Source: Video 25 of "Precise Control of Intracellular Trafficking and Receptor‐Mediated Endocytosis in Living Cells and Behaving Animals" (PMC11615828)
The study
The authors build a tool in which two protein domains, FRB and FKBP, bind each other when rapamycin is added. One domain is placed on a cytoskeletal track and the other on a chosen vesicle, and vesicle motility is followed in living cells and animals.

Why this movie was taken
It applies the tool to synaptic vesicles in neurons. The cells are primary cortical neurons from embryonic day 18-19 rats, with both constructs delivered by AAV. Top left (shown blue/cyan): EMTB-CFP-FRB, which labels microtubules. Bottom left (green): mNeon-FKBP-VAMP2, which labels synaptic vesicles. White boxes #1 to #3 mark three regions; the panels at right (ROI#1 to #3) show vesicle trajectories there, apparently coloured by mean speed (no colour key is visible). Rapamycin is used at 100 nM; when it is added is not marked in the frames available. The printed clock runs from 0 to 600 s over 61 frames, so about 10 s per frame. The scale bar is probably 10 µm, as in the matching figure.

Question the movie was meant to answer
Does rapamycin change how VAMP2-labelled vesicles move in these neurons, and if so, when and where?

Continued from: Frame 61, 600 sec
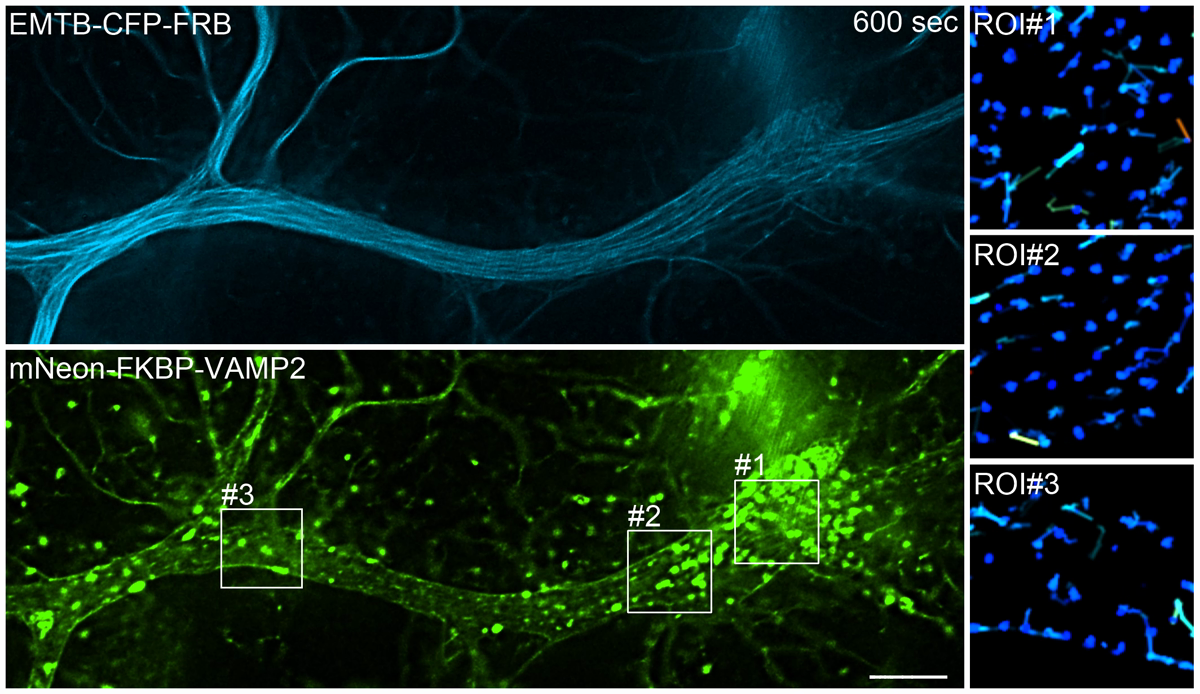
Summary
Kinesins and dynein normally haul VAMP2 carriers along microtubules, which EMTB marks as parallel bundles in this cortical neuron's process. From 0 to 300 seconds, carriers moved in a stop-and-go manner: most shuffled locally, a few stepped a micrometre or more, and some followed the process axis or its margin. Movement eased gradually over this baseline, from about 0.15–0.2 to 0.1 µm per 10 seconds, without a sudden stop. After rapamycin at 300 seconds, FKBP on VAMP2 should join FRB on EMTB. Carriers moved on for roughly 20 seconds, then fell to near tracking jitter, about 0.05 µm, by 350–360 seconds in all three regions, and stayed there to 600 seconds.

Over the same minute VAMP2 began to outline microtubules, brightening by about 40% along thin branches while the space beside them darkened. EMTB-CFP dimmed by nearly 20%, probably because bound mNeon quenched it. The bundles persisted, so track loss does not explain the arrest.

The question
Rapamycin is followed by near-complete arrest of the visible VAMP2 carriers, beginning after about 20 seconds, largely complete within a minute and lasting to the end. It appears in regions 1, 2 and 3 alike; region 2 was as mobile as the others beforehand. The movie answers when and where clearly. Cause is well supported, because arrest, VAMP2 recruitment and CFP dimming share one onset, which spontaneous slowing or light damage would not predict. The baseline was already slowing, however, so a before-and-after ratio would overstate the drug's share. This movie has no control neuron; in the authors' COS7 cells, vesicles without FKBP kept moving in rapamycin, whereas VAMP2 carriers with FKBP stopped. Fading old paths obscure the rate, and 10-second sampling can miss fast cargo.

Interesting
VAMP2 becomes continuous along thin branches by 350 seconds and more so by 510. Its correlation with EMTB there is flat near 0.2 before rapamycin, about 0.4 at 350 seconds and 0.5 at the end. Confidence in the change is high; whether small carriers or dispersed VAMP2 are captured is a guess. Photobleaching a branch before and after rapamycin, with and without FRB, would tell a mobile pool from fixed vesicles.

EMTB-CFP dims abruptly as VAMP2 arrives. Energy transfer to mNeon is likely, as the authors' COS7 movie shows CFP dimming while their energy-transfer signal rises, but a focus or medium change at addition could contribute. Bleaching mNeon at the end should restore CFP if this is right.

Carrier paths line the margin of region 3 before rapamycin, where VAMP2 itself forms a thin thread. A peripheral bundle, edge membrane or adjacent neurite could each explain it; the line is clear, its cause is not. Super-resolution imaging with markers of microtubule modifications and a membrane label would test this.

